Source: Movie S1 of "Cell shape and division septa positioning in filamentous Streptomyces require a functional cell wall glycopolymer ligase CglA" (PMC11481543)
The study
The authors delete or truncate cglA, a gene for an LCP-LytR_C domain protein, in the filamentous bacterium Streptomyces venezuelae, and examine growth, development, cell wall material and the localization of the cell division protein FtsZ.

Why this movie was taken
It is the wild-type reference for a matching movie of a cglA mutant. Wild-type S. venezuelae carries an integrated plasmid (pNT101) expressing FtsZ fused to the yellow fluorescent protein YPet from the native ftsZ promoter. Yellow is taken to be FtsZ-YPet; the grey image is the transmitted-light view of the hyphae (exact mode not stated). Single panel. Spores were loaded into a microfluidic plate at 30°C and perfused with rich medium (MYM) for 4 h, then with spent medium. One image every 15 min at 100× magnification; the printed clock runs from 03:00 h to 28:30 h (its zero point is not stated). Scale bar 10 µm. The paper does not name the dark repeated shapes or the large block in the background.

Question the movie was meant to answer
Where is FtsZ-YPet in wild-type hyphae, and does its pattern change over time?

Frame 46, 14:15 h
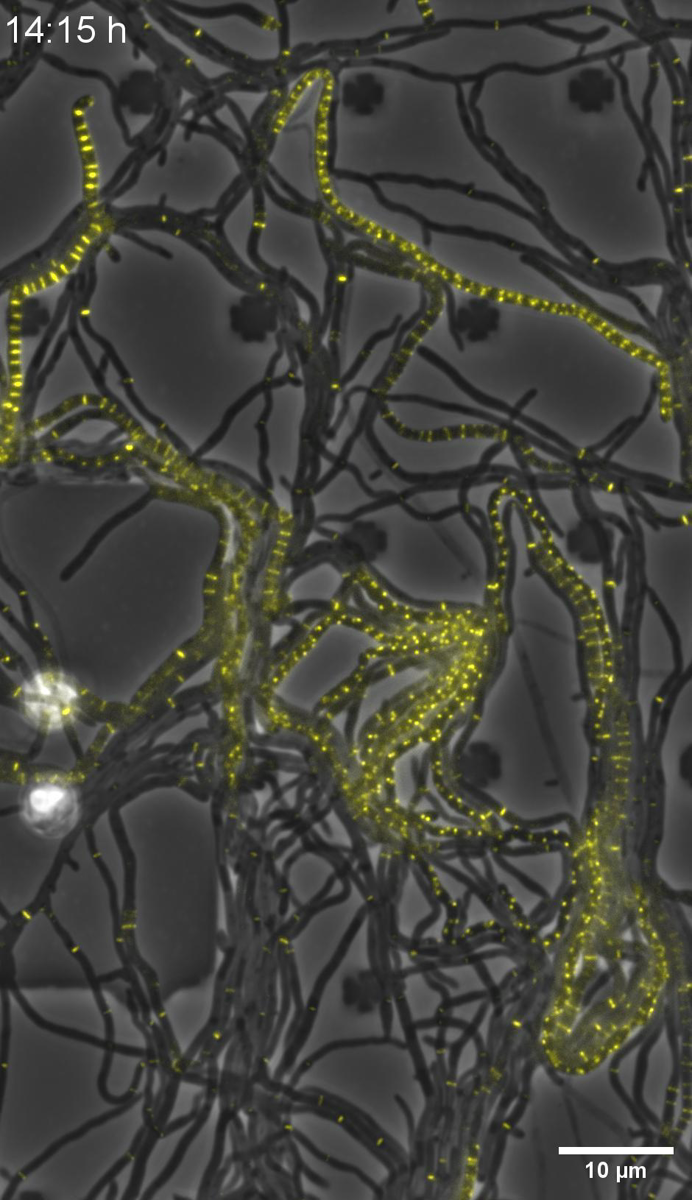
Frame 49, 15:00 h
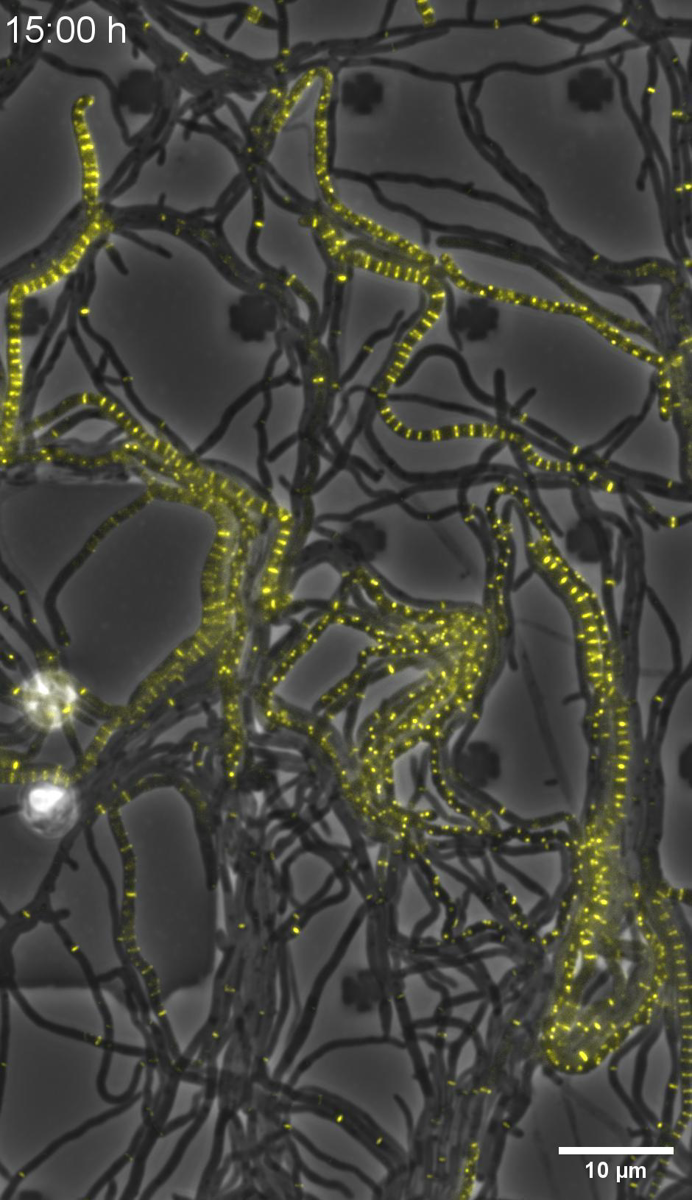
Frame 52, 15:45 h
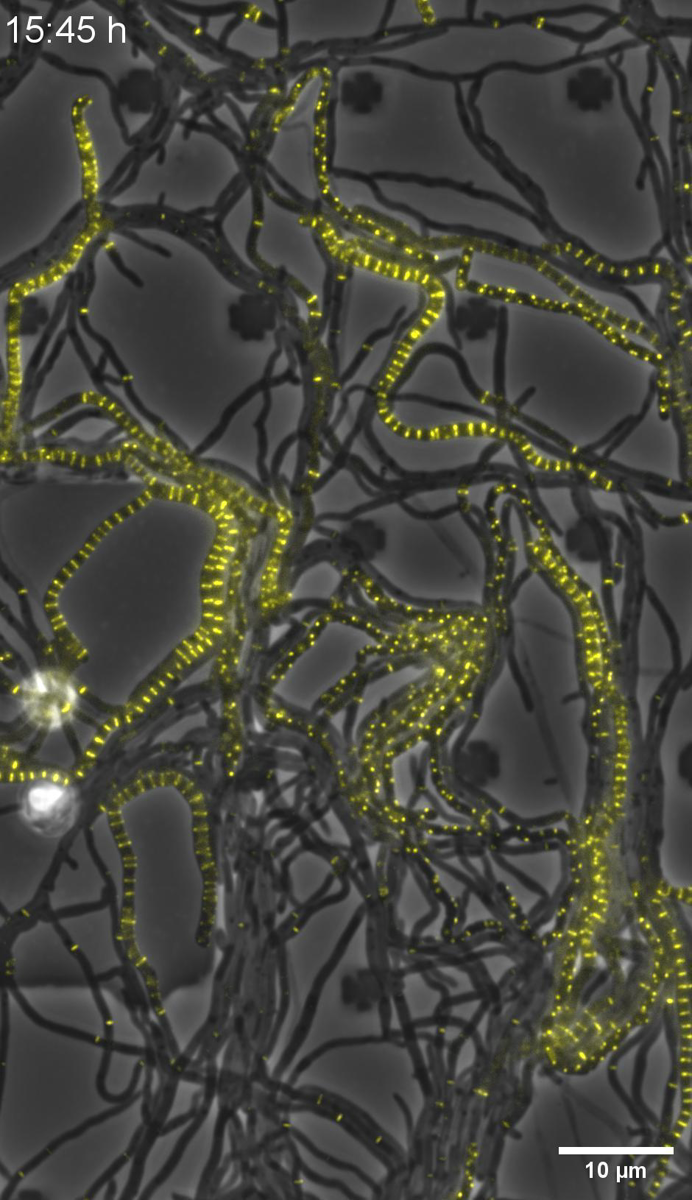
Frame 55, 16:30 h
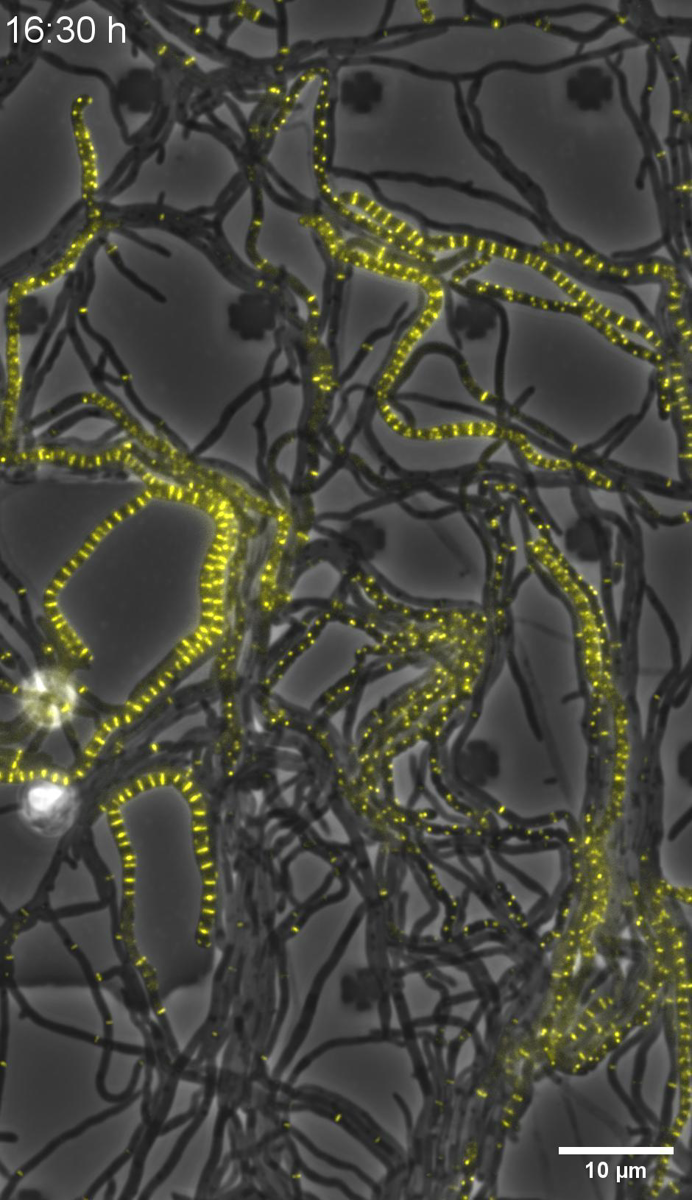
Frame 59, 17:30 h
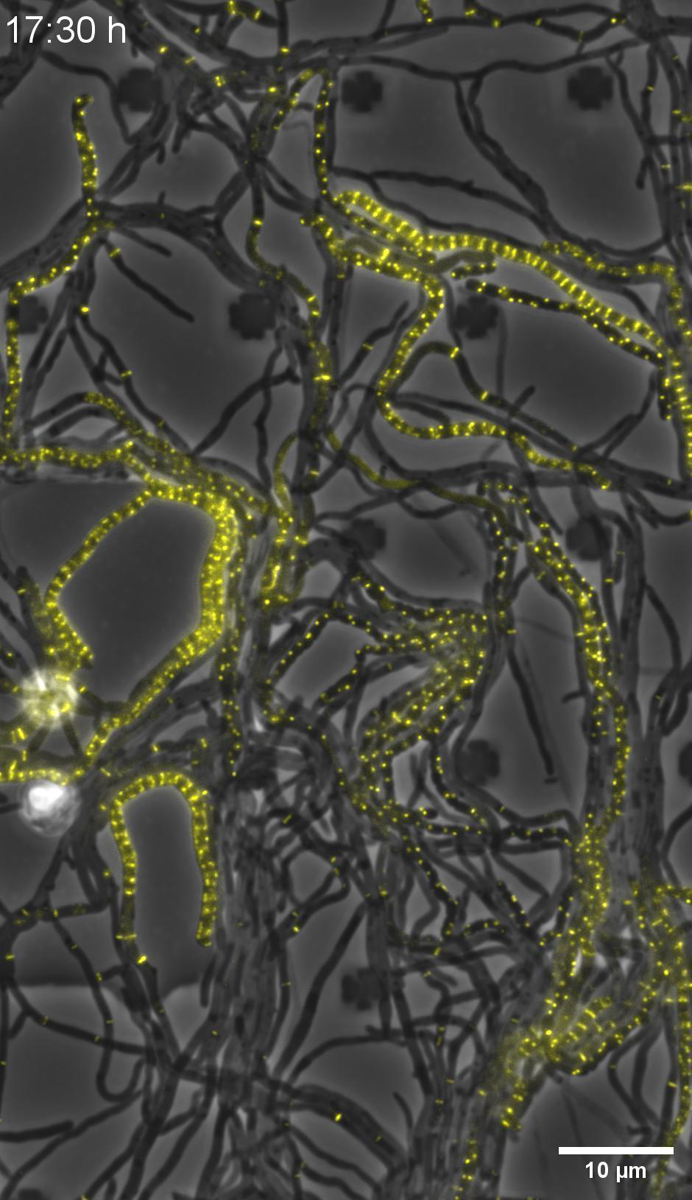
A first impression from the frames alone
A wild-type ladder gives way to a lengthwise FtsZ-YPet structure that lasts about 10 h. Seen: clear FtsZ-YPet rungs at 14:15-15:45 h become uneven spots, and from about 17:30 h a streak runs along the hyphal axis. It outlasts the surrounding haze. In some late close-ups it looks like a narrow elongated loop, and it is still there at 28:30 h. Neighbouring ladders instead become midline spots. Inference: one compartment may have failed septation, with FtsZ collapsing into a stable axial bundle, spiral or membrane-bound sheet. A lengthwise septum is also possible. Such a structure in the reference strain sets a background rate for judging misplaced FtsZ in the cglA mutant. Overlapping hyphae are the main alternative.

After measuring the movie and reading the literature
Lengthwise FtsZ strand after division rings are lost
In one normal Streptomyces hypha that was cutting itself into spores, some division rings were lost, and in one of the resulting over-long compartments the ring protein FtsZ formed a lengthwise strand that changed shape over about nine hours; one weaker example was seen elsewhere in the same movie.

What could not be tested comes first. There is no z-stack, membrane dye or FRAP, so strand geometry, septum closure and turnover are open. The one proxy, frame-to-frame correlation, shows no more turnover than in ordinary dots. The claim rests on one long-lived strand and one weaker one, in one wild-type movie.

Streptomyces spores are made when FtsZ assembles a ladder of rings along a hypha and each ring closes into a septum. In this movie most rungs shrink to midline dots, as expected. One stretch beside the block differs.

A kymograph along that hypha shows six main rungs at frames 47-50. By frame 60 three are gone, although one may have merged with its neighbour. One of them, at 6.4 µm, was strong before it shifted and faded over frames 52-58. The rungs on either side of it remain as dots about 3.3 µm apart. From frame 59 (17:30) a strand runs lengthwise from the upper dot. A ridge detector blind to hyphal axis ranks it first of 841 tracks, with detections from frame 58 to 103. After about frame 95 it is weak and a neighbour adds signal, so nine hours is firm.

The first reader's observation is right. The interpretation is partly right: septation failed locally, but a "stable" bundle or sheet does not fit. The strand is an L, a hairpin, a fan, a line, a Y and finally an arc on the other side, and its lateral peak wanders by over half a micrometre. That argues against a lengthwise septum and fits rearranging FtsZ polymer, perhaps helical; this is inference. Ring loss is not sufficient: only one of three losses was followed by a strand, and the adjacent long compartment went dark.

Stacked hyphae cannot be excluded in one plane. However, the strand begins at a former rung of the same ladder, and a shorter streak recurs at the edge of an exposed hypha, frames 66-93; its ring history was not measured. None of seven mutant detector sites viewed is a strand, a weak negative from one field. Movie S3 labels another protein.

The paper describes the wild-type ladder as characteristic and shows a different hypha at 12 h; the supplement passages add nothing. The nearest opened result is spiral-like, dynamic FtsZ in a sepX dynB double mutant. Ring destabilisation in dynAB and gaps in sepH mutants are also known, and longitudinal septa occur in SsgB mutants but in none of over 1011 wild-type spores. What remains new is a wild-type instance followed for hours: a caution for scoring misplaced FtsZ, without a rate.

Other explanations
(1) Lengthwise septum or static sheet: about 8%. For: axial orientation; consecutive-frame correlation no lower than for dots; SsgB mutants make longitudinal septa. Against: shape and side change; no dividing line seen, though the transmitted image could not resolve one well. (2) Stacked hyphae, or a ring edge-on in a tilted hypha: about 13%. For: crowded bundle, no z-stack; haze to the right at f62-64 and the rung at f98-103 do belong to a neighbour. Against: the strand starts at a former rung of the same ladder and appears inside one dark profile; a second streak lies in a less crowded hypha. (3) Aggregate or dying compartment: about 9%. For: one isolated compartment, viability unknown. Against: an inert aggregate should keep its shape. Drift, splicing and saturation do not explain it: neighbouring dots stay in register and <1% of pixels are saturated.

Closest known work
Nearest: PMC8748795 (SepX; passages opened): in rare sporulation-like events of a sepX dynB double mutant, Z-rings are loose and dynamic with spiral-like FtsZ structures. Same: dynamic non-ring FtsZ in sporulating S. venezuelae. Left as new: a case in the wild-type reference strain, confined to one over-long compartment, followed for about 9 h. PMC7968930 (SepH; passages opened): larger compartments and ladder gaps with no discrete FtsZ signal in a sepH mutant; cites the dynAB mutant (Schlimpert 2017, original not opened) where assembled rings destabilise. Differs: mutants, no strand described in the passages. PMC8061694 (SsgB; passages opened): longitudinal septa in mutants, none in over 1011 wild-type spores; S. coelicolor, completed division. PMC5943314 (YlmD/E; passages opened): irregular ladders in mutants, no axial strand in the passages. PMC9823044 (FtsZ phosphorylation; passages opened): aberrant spores in mutants. Sen 2019 spiralling septation mutants: seen only as a reference title, not opened. The search covers only open PMC titles and abstracts.

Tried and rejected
Against my reading: frame-to-frame correlation shows no turnover beyond ordinary dots; 2 of 3 lost rungs left no strand; strand signal does fall about threefold by f103; no repeat found in the mutant movie. The first axial detector relied on transmitted-light orientation; viewed hits were cross-walls or rows of dots and it missed the target, so its counts are not used. The ridge detector also has many false hits: 5 of 7 wild-type and 7 of 7 mutant sites viewed were rungs, dots, glare or haze. No rate per compartment can be given. Two scripts failed on a version error.

